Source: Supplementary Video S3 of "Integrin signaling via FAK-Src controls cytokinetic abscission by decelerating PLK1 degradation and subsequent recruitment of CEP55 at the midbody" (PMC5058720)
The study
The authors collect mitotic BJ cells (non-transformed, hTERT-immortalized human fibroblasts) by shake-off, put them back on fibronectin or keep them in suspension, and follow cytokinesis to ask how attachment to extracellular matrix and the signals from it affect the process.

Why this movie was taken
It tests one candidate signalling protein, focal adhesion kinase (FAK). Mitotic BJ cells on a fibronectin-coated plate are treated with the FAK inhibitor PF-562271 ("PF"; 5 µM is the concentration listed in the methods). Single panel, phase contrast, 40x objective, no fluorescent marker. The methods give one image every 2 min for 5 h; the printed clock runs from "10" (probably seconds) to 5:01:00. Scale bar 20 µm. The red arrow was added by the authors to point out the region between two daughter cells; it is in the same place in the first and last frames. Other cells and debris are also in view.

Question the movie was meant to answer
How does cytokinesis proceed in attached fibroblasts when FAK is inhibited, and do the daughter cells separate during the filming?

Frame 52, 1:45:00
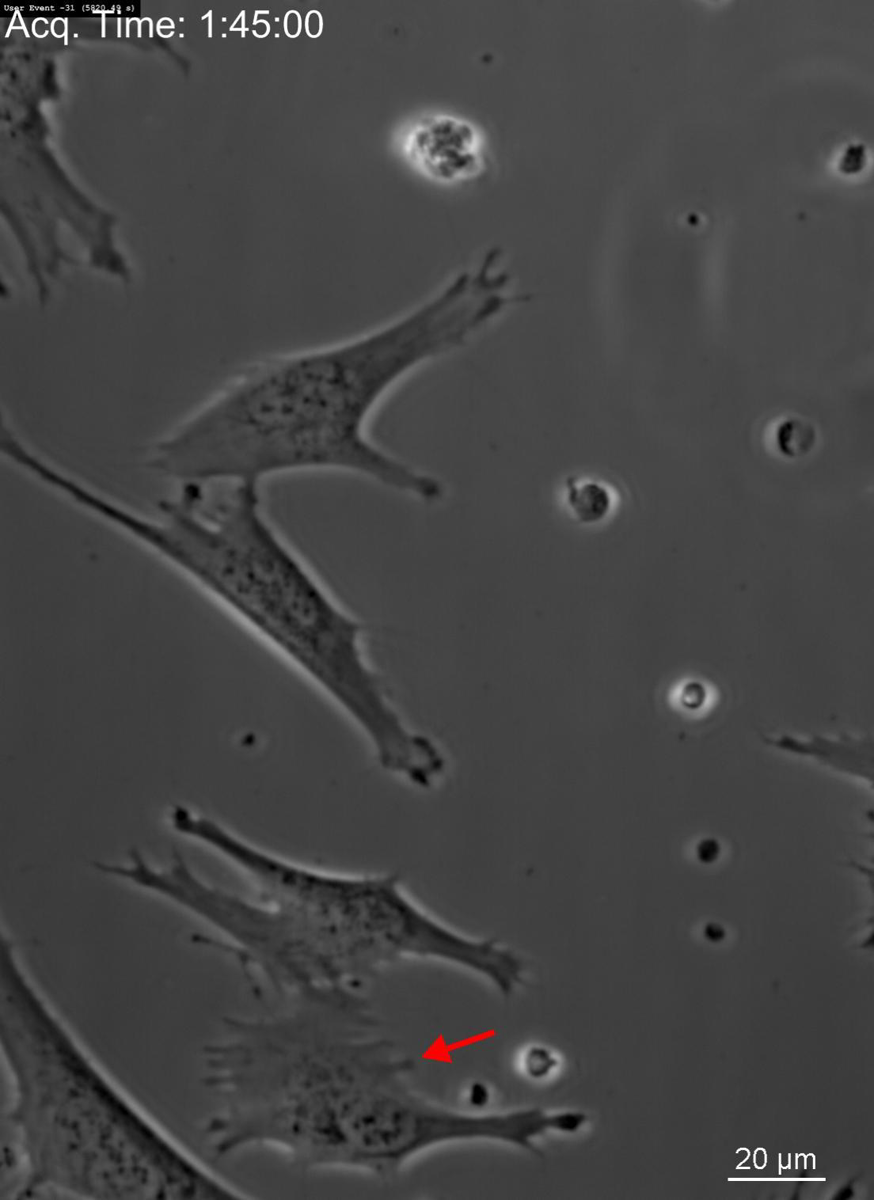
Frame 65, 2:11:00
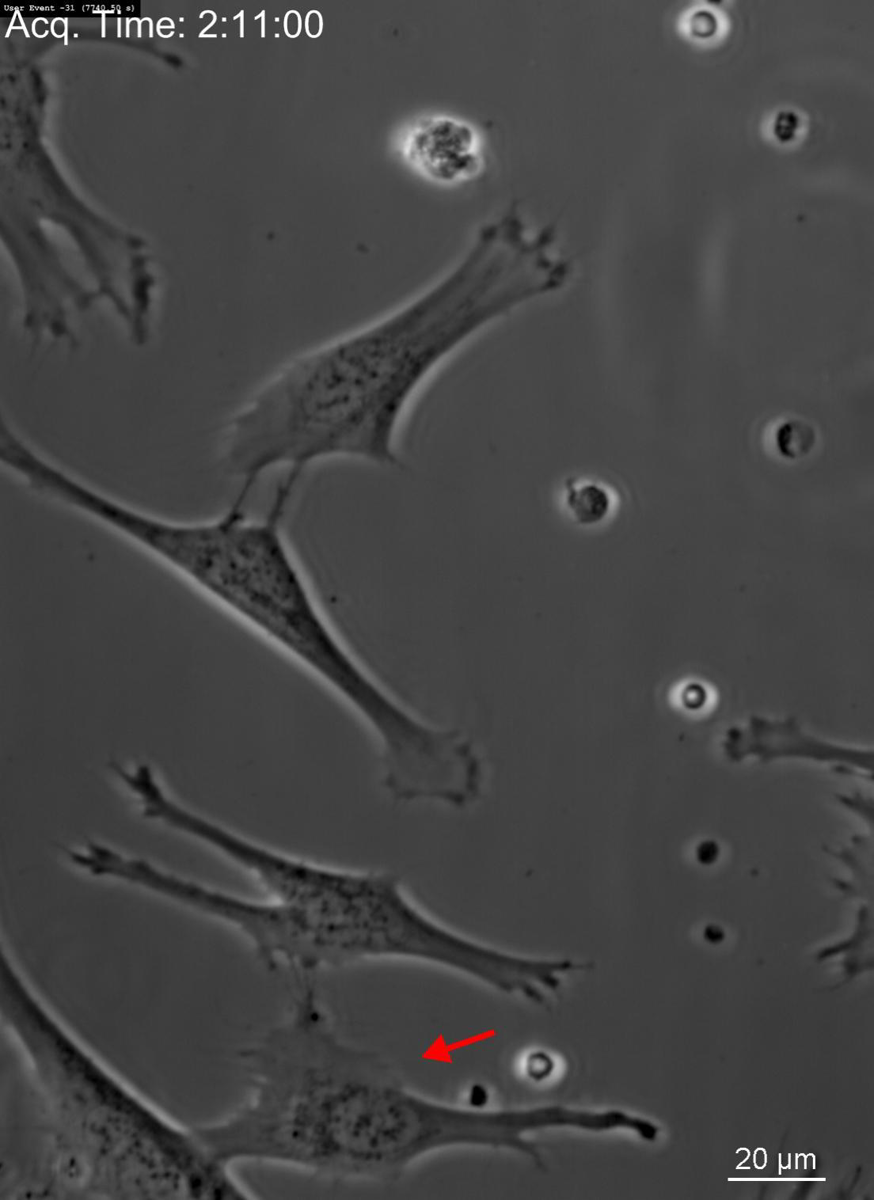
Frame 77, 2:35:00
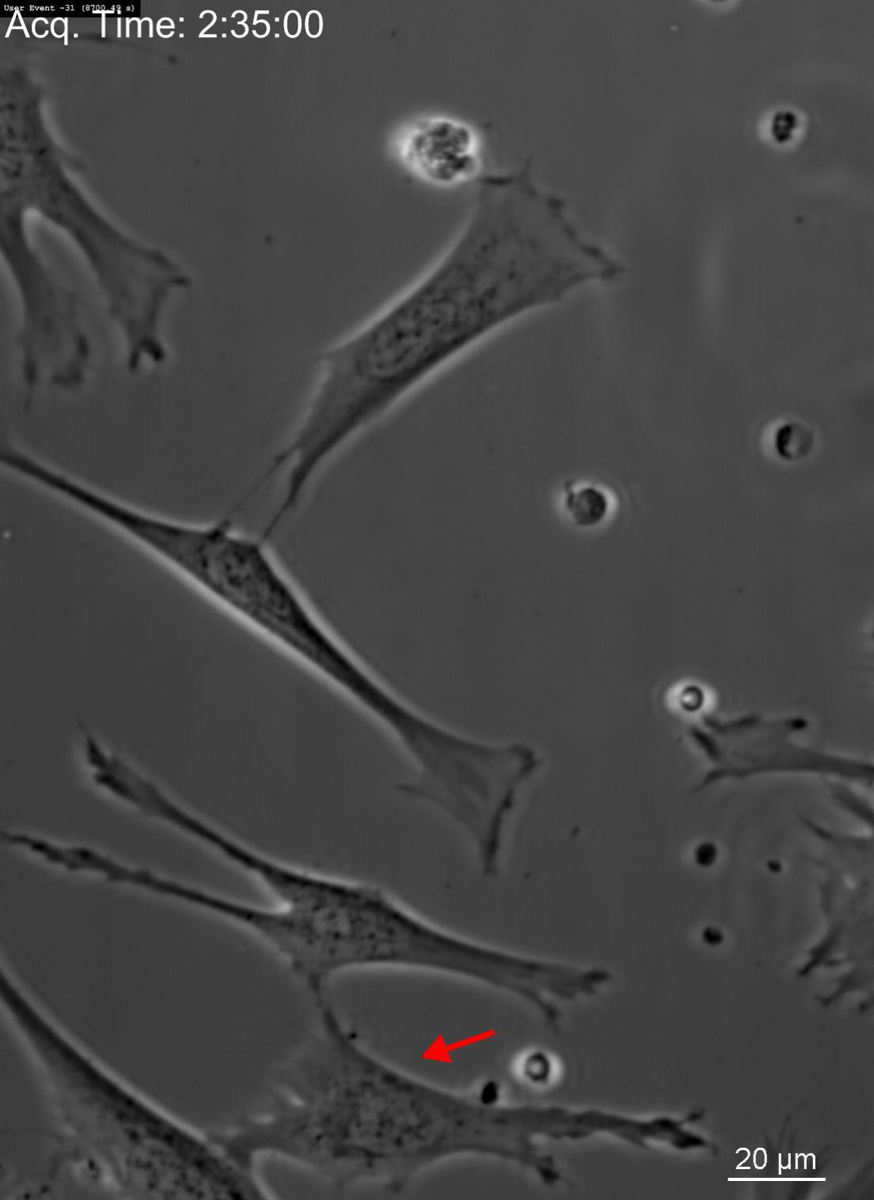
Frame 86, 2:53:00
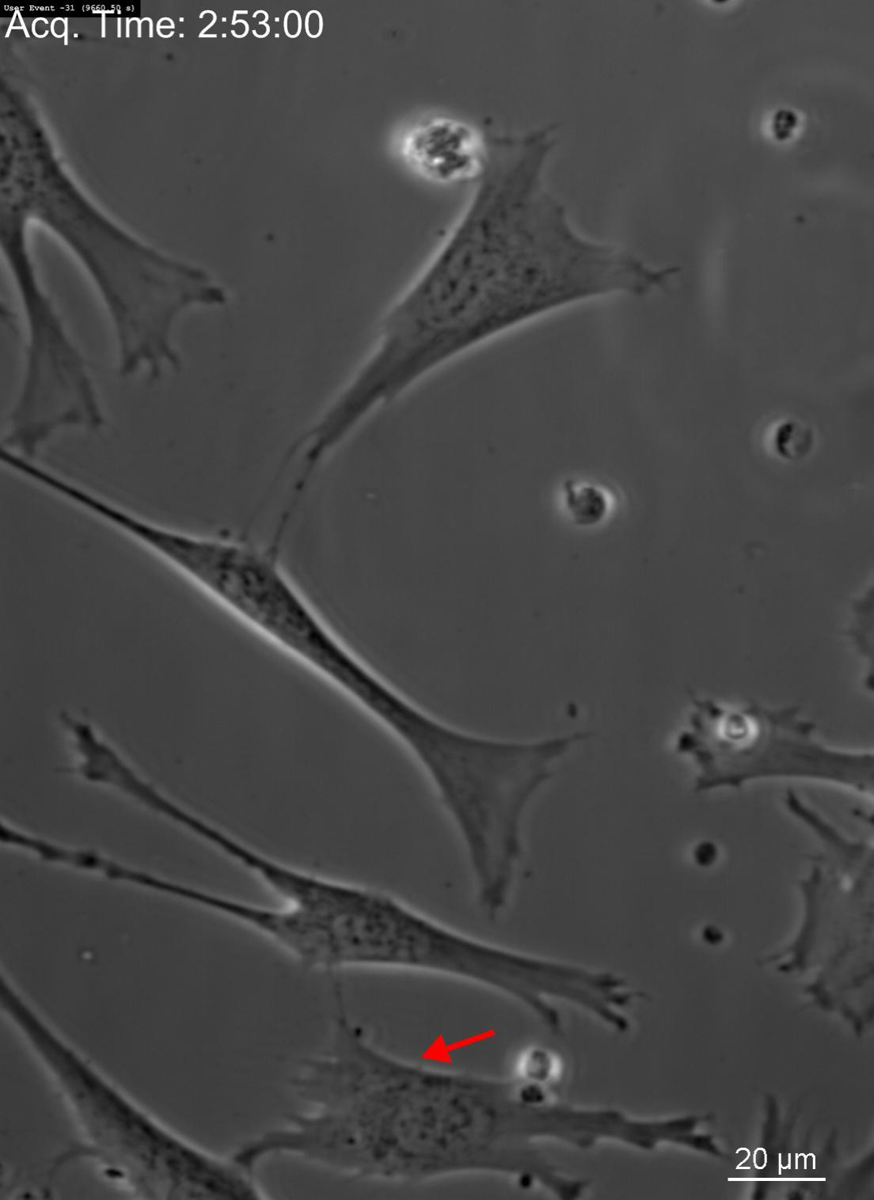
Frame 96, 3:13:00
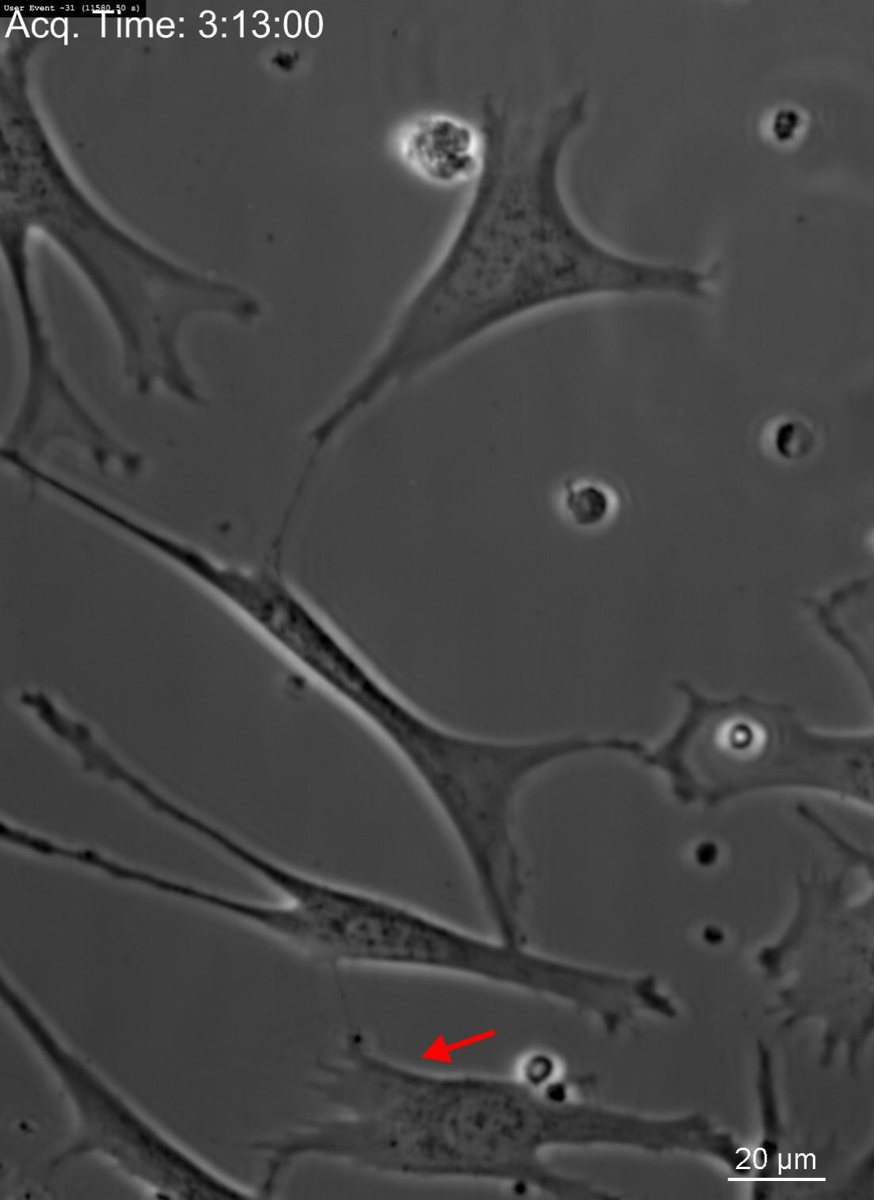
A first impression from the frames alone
The link refills while the midbody-like bead sits off its axis. Frames: the neck thins to fine threads near 2:11-2:19, fills into a dark continuous neck by about 2:35, and is a thin filament again by 2:53. While the neck is full, the bead lies on the lower sister's concave flank, a few micrometres from where the threads meet its peak. Knowledge: a midbody normally sits within the bridge, and bridges usually thin progressively before abscission. Inference: cytoplasm or a protrusion advanced along the link and passed the bead. The bead is then either a midbody on a separate bridge pressed to the flank, or not the midbody of this neck. This is the strongest internal challenge to reading the visible neck as the uncut bridge.

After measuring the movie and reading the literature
Two threads merge beside an off-axis bead
In one drug-treated fibroblast pair, a link between the sister cells that seemed to refill was mainly two thin threads running together, and a bead that may be the midbody had already moved about 3 µm to one side.

What cannot be tested comes first: the movie has no marker, so neither thread nor bead can be identified, and there is one untreated attached pair for comparison.

The first reader saw the arrowed sisters' link thin, refill and thin again, with the bead beside it. In the pixels the thinning is clear. What is left is two threads about 2 µm apart, resolved in 9 of 9 frames from 68 to 76 and in 0 of 175 rows of empty medium; they are one line by frame 81. Total darkness across the middle of the link, summed over both threads, is about 96 units before merging, about 118 at frames 74-77, and about 93 at 80-84, then falls to 39-46. So the middle of the link is not refilled; the threads overlap. Some thickening is real: the upper end darkens two- to fourfold, more than overlap predicts, and frame 80 peaks at 137. At 2:35, the moment called full, the middle is at thread level. Focus is steady.

The bead is indeed about 3 µm off axis during this episode. Order matters: it was at the foot of the link by frame 64 and aside by 68-72, before the darkening, so nothing needed to pass it. It can be followed to the cleft between the sisters at 37 min, with doubt at frames 41-43. I think it is the midbody (0.65, inference). At 96-98 the last filament meets it again, but at 102-104 it is 1.5-2.6 µm aside, so the relation remains open.

Comparisons: the second pair in S3 also has two threads, a bead at the foot of one, and a thickening that travels along the other. So flow along a thread occurs in 1 of 2 pairs and may contribute to the arrowed one. In S1 the bead stays in the neck in 13 of 13 sampled frames, yet those untreated sisters also share a second, broad contact. S2 forms no thin link. This gives no ground for blaming FAK inhibition.

The paper shows this pair at 1, 2, 3 and 5 h as one uncut bridge, with no panel during the episode. The nearest work opened, PMC5823655, describes stretched membrane bridges that outlast midbody proteins in the same cells. What is left as new is descriptive and rests on one pair. It is a caution about calling every visible neck the midbody bridge; it neither shows that abscission occurred nor refutes the authors' claim.

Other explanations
(a) Cytoplasm or a protrusion ran along the link and passed the bead (the proposed reading). For: upper-end darkening; a thickening does travel along one thread of the second pair (1 of 2 pairs: darkness 30-45 px above its foot 13-15 at frames 74-77, 35 at 81, 7 at 86). Against: bead was already at the foot by 64 and aside by 68-72; mid-link total barely rises. A smaller flow added to merging stays possible. About 0.2.
(b) One bridge, bead displaced only in projection. For: filament meets the bead at 96-98. Against: two threads resolved; bead lies on both sides of the neck at different times. About 0.1.
(c) Bead is debris (separate question). For: round, refractile, debris common. Against: between the sisters from about 37 min and moves with the link. About 0.35 that it is not the midbody.
(d) Focus or display artefact. Against: steady sharpness, no repeated frames. Under 0.05.

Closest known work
Nearest: PMC5823655 (passages opened). Same laboratory and BJ cells; after suspension, midbody proteins are lost and traction stretches the remaining membrane bridge until it breaks. Same: stretched links between migrating sisters, possibly without a working midbody. Differs: no FAK inhibitor; no paired threads merging in the passages read.
PMC5058720 (source; passages and figures opened): same pair, stretched bridge only.
PMC9730121 (passages opened): review of bridge thinning, tension, rupture and midbody remnants.
PMC7142149 (passages opened): primary fibroblasts divide without CEP55 and ESCRT-III.
PMC7994562 (search result only): midbody remnants kept by one daughter or secreted.
Left as new: only the description, in one pair, of two threads merging beside a displaced bead. None of the titles and openings returned by seven searches describes it.

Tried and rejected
Free-running bead tracker lost the bead; replaced by hand seeds with local refinement (10, 17). First two-minimum count missed thread pairs at frames 70 and 76 in most rows (10); replaced by a thread-centred count with a null (35). Second-pair path measure ran into the cell body (22); replaced by a foot-anchored one (27), whose lowest segment is still affected by the cell edge (22 at frame 66). "Ends first, middle later" withdrawn (12). "No second contact in S1" withdrawn (35). Global focus change rejected (32). S1 and S3 bead offsets were measured differently (edge midpoint against fitted line), so they are not compared numerically. Whether a strand joins bead to lower sister after frame 120 is undecided (17).

